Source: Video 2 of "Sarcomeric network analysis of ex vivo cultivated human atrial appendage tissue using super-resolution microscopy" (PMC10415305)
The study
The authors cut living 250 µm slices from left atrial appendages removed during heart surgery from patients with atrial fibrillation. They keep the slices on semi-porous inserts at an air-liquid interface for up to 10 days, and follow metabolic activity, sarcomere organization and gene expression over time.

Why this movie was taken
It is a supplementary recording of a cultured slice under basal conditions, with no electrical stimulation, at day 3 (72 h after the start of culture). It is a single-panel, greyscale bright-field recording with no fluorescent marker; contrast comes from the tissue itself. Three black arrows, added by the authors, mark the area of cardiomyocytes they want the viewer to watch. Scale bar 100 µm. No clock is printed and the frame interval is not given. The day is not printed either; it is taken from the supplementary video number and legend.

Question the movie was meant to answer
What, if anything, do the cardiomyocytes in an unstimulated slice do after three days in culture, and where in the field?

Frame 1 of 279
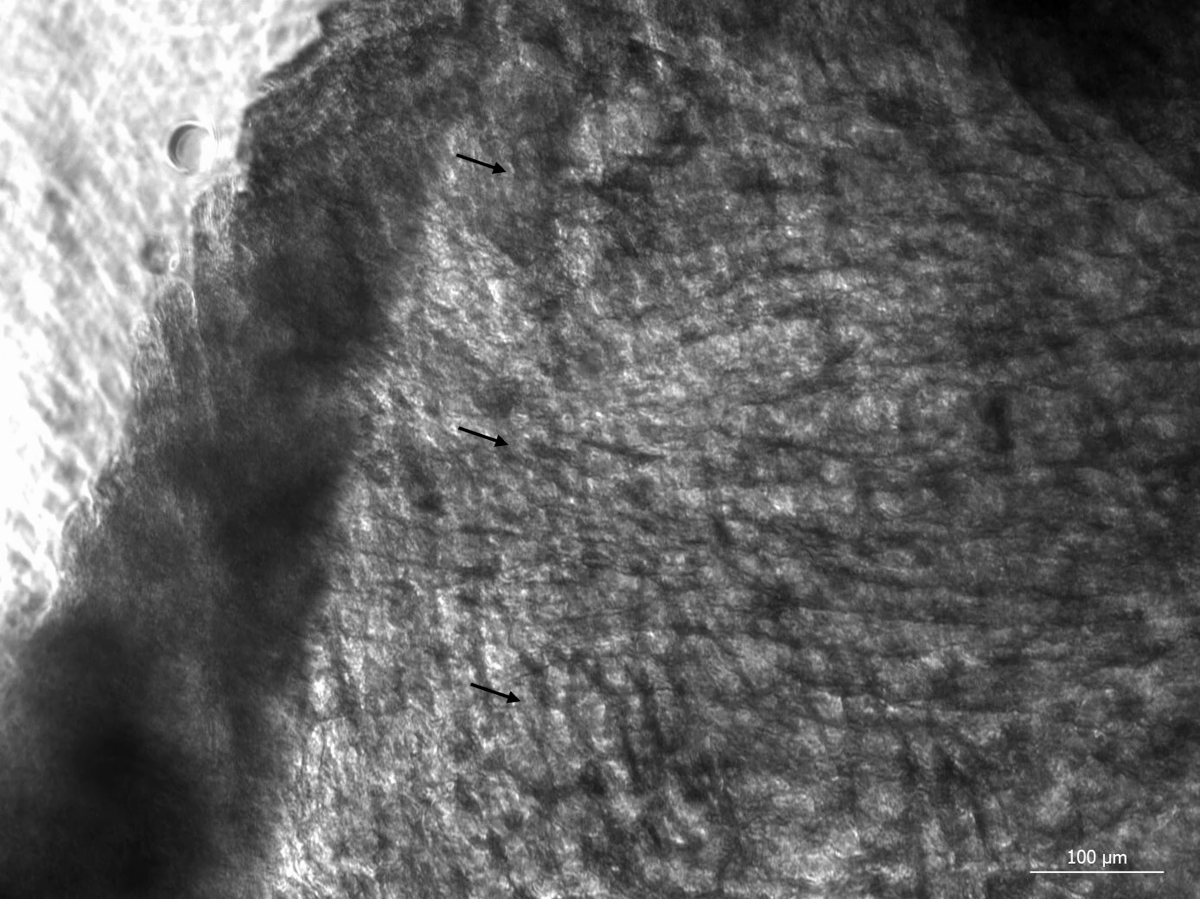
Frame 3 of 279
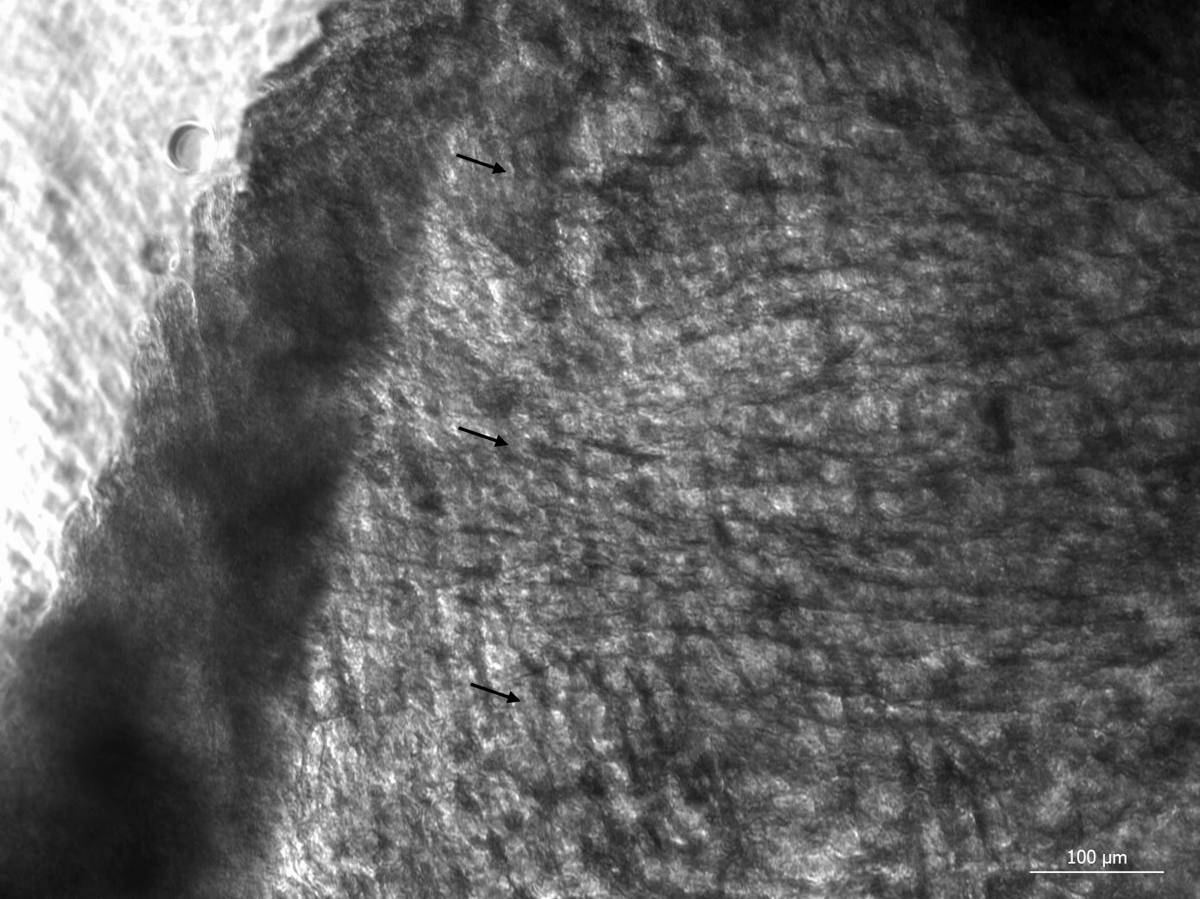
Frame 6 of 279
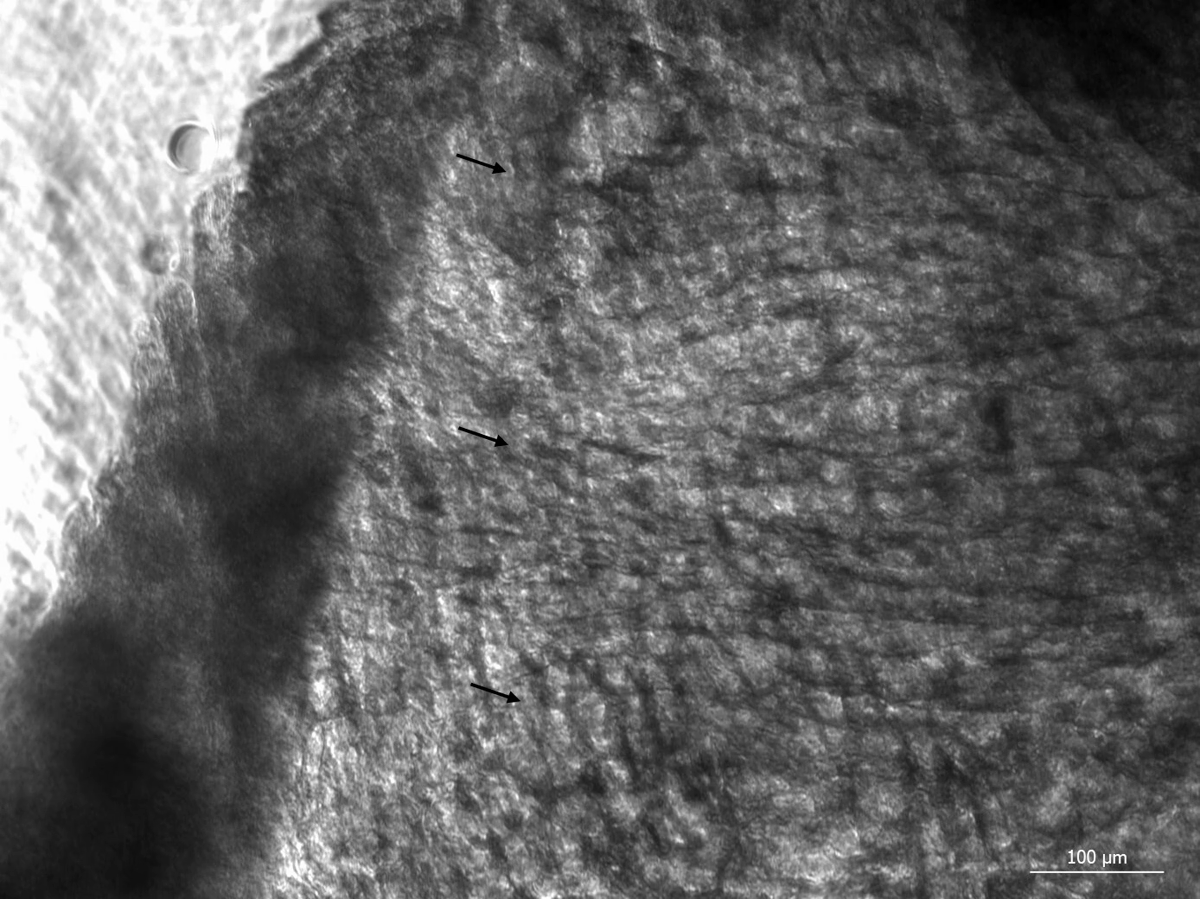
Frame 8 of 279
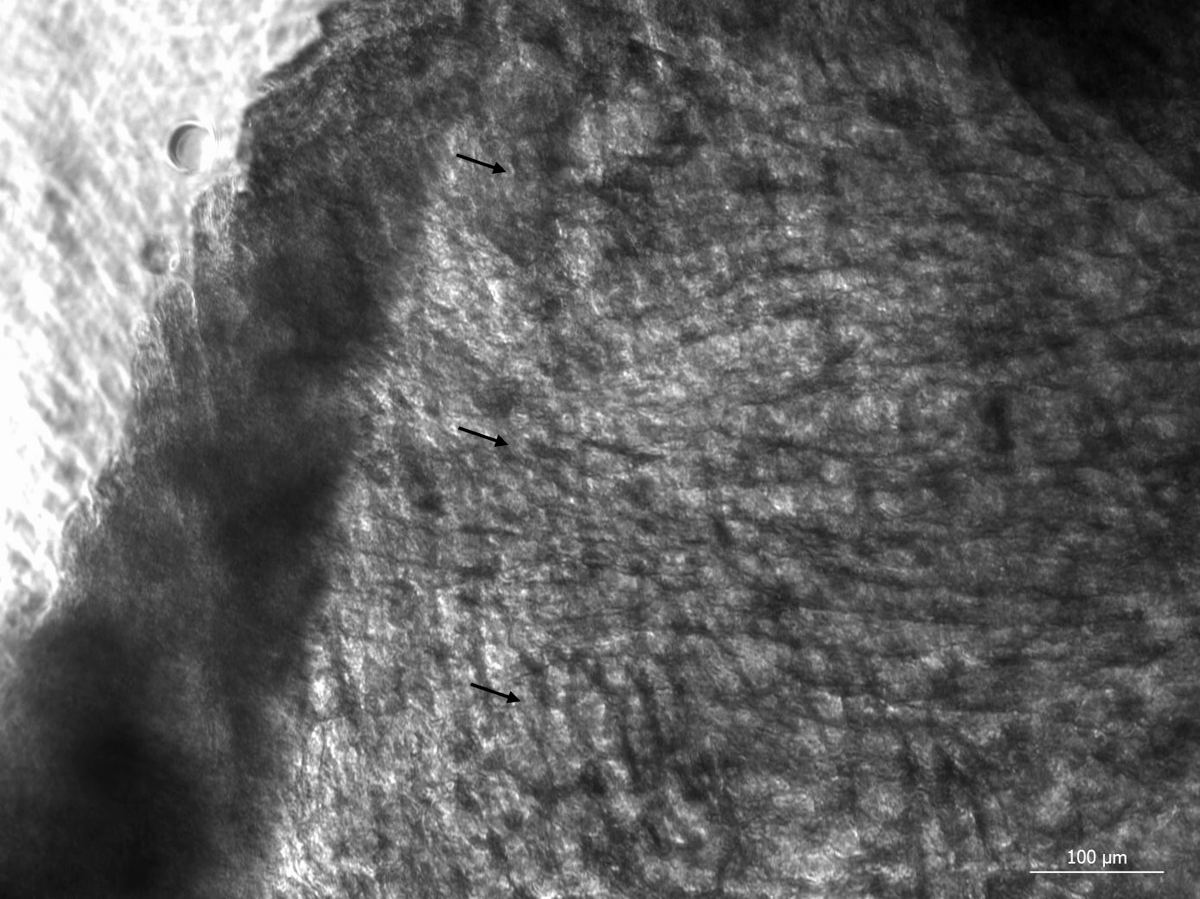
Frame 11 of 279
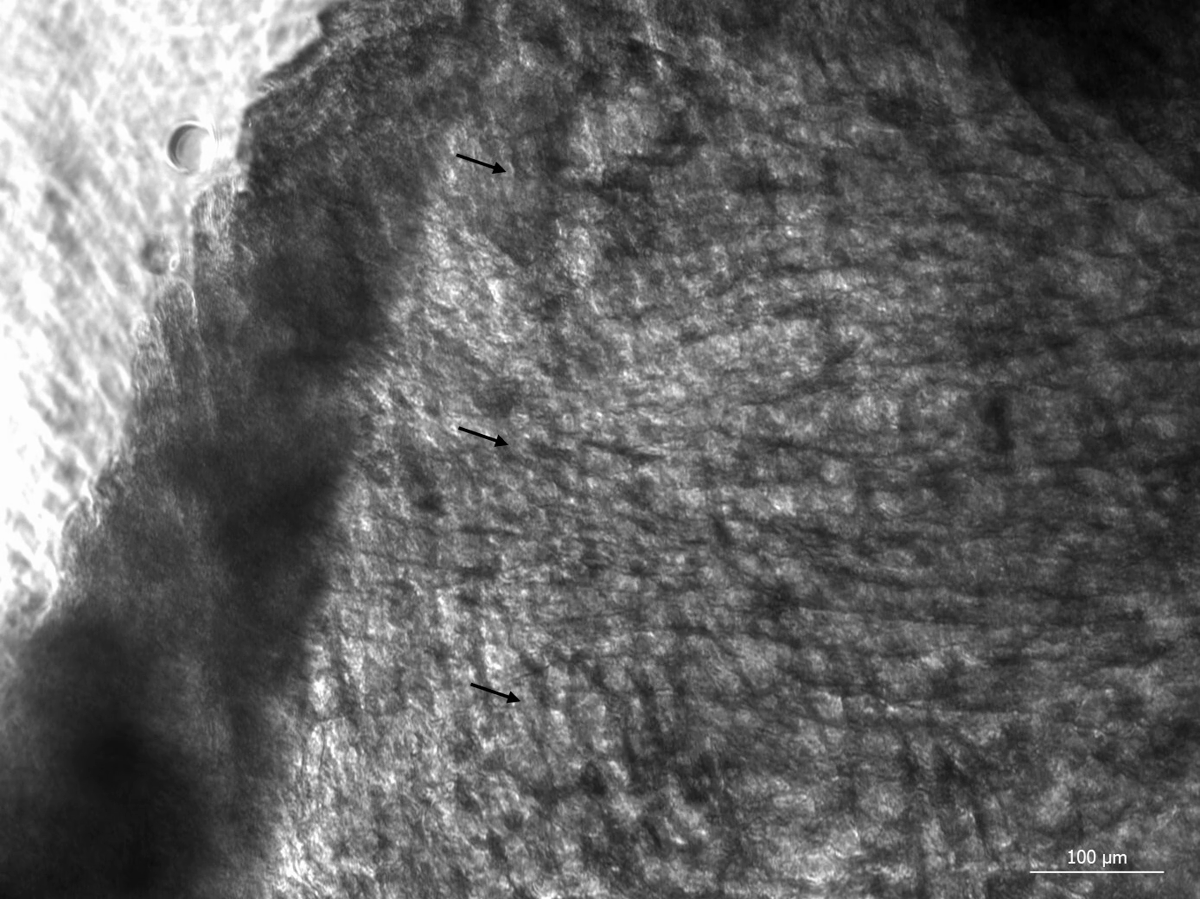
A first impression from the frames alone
Fine texture changes most above the streak, while bulk displacement is largest below it. The kymograph line crosses the dark streak by the middle arrow. Intermittent brightness changes are concentrated on the side toward the upper arrow, up to the streak, and the tissue just beyond it is much steadier. The tracked displacement in the notes is instead largest beside and beyond the lower arrow. If texture change reports local deformation or thickening, the actively shortening cells may lie mainly between the upper and middle arrows, with the lower part largely pushed or pulled. This qualifies the summary's picture of one uniformly active strip and its statement that the streak is not a border: it may separate different mechanical roles even though both sides move in time. The kymograph samples one line near the point of least motion, and tissue above the streak is brighter and more contrasted, which could exaggerate the difference.

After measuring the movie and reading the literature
Tissue both sides of a streak shortens together
In one three-day-old slice of human atrium, tissue just above and below a dark streak shortened together in 23 of 28 beats, so flickering texture above the streak does not show that the tissue below is only being pulled; which cells make force was not tested.

Which cells make force here was not tested: that needs calcium, voltage or force recording, and only brightfield images exist. What follows concerns one strip in one slice.

The first reader proposed that a dark streak separates contracting muscle, above, from muscle merely moved, below. Two observations hold. Displacement is largest below the streak, and fine texture changes most above it: 0.265 of local contrast against 0.164 just past the streak, in 275 of 279 frames. Injected pure shifts leave only about 0.02, so this is not simple movement.

But the steady tissue is a gap, not half the strip. A second zone lower down measures 0.212, against 0.04-0.05 in quiet tissue. The strip slants away from the single kymograph line, and at x=660 the pattern reverses.

The strip's two ends move in opposite directions (r=-0.79) about a nearly still point near the streak. Taking 28 shortening events below the streak, the segment just above also shortened in 23 of 28, where chance gives about 13 (95th percentile 18), and widened in 27 of 28. The top of the strip moved inward in 24 of 28. A passive piece in series should lengthen instead, as the wound does in cryoinjured engineered tissue (PMC11888419). Shortening is also greatest below the streak. I infer contracting cells on both sides, about 75% likely.

Several measurements weaken this. Quiet tissue beside the strip also shortens in phase (r=0.62-0.88), four to seven times less, so tethered tissue can follow the beat. Widening accompanies passive compression too. The uppermost third joined only 18 of 28 events, no better than the chance limit. Contraction at another depth, or outside the field, remains possible. The far lower end moves almost as a block and may be carried.

Texture change is a poor guide to who contracts. Above the streak it does not follow that segment's own strain (r=0.00) and only weakly follows the lower beat (0.32); below, the values are 0.55 and 0.60. Unsynchronised cells or motion through focus could both explain this, and these images cannot separate them. In the other two movies the peaks of texture change and motion also partly separate, although overall they correlate (0.63 and 0.49).

The source paper calls this a region of contracting cells and plots no motion in any of its five figures or its supplement. Uneven contraction in brightfield video is known, most closely in PMC13492994. What is left is one modest example in human atrium.

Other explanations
1. First reader's reading (active above, lower part mostly carried). For: highest residual above; y 780-880 moves nearly as a block (motion PC1 0.92, residual 0.122), so that end may be carried; neighbouring quiet tissue shows that tethered tissue can shorten in phase. Against: shortening is greatest below the streak (SD 0.45 px at 610-770 against 0.21 at 290-450), larger than the upper source meant to drive it. Also, upper texture change does not follow the strain of its own segment (r=0.00, null 95% 0.11), so it is a poor marker of shortening. About 10%.
2. The driver is out of the field or at another depth, and the lower strip recoils or is dragged. For: the lower frame edge moves strongly; the slice is 250 um thick; quiet neighbours shorten in phase. Against: the top end moves the opposite way (24 of 28), pointing to a centre in the field in projection. Depth cannot be tested. About 15%.
3. Upper texture change is out-of-plane motion or defocus of a synchronous beat. For: thick slice in transmitted light, 0.53 of its power at 0.08-0.16 cycles/frame, and weak but real locking to the lower displacement (r=0.32). Against: weak locking compared with the lower zone (0.60). About 50%; compatible with the main explanation.
4. Compression, contrast or jitter makes the hot spots. Against: normalised background 0.04-0.05, both halves agree, shift injection. Under 3%.
5. Line placement made the lower side look steady. Supported by parallel kymographs; explains the one-sidedness, not the real gap.

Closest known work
NEAREST: PMC13492994 (opened, passages): brightfield displacement and strain pipeline for engineered cardiac microbundles, with asynchrony and heterogeneity measures. Same: unlabelled video, regional strain, uneven contraction. Differs: iPSC microbundles, and no residual-texture measure in the passages read. Left as new: only this example in one human atrial slice, where texture change and shortening rank the regions differently.
PMC11888419 (opened, passages): cryowounded engineered tissue whose remote zone shortens while the wound is stretched. Same: strain sign separates active from passive. Differs: here both sides shorten.
PMC8105719 (opened, passages): local calcium releases and spontaneous whole-slice contractions in rat ventricular slices. Differs: calcium dye, cryoinjury.
PMC9985600 (opened, passages): human atrial slices, some contracting before pacing. Differs: preload and pacing; no regional strain in the passages read.
PMC8905341, PMC6224482 (search openings only): cultured human atrial trabeculae; marker-free deformation tracking.

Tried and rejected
A travelling thickening wave, suggested by slanted bands in the width plot: best lags were 0 or 1 frame above y 750 and correlations fell to 0.1-0.3 away from the reference; lags of -2 to -4 frames below y 750 are not interpreted. Thickening as proof of activity: dropped, because passive incompressible tissue does the same. In-phase shortening as proof on its own: dropped, because quiet neighbouring tissue does it too. Counting 28 of 28 for the lower segments: dropped as circular. One-step tracking was replaced by three-iteration warping in the main movie. Pixel-scale strain was noisy, so 160 px segments were used. Texture change as a measure of contraction strength: rejected, no correlation with own-segment strain above the streak (r=0.00) but r=0.55 below.

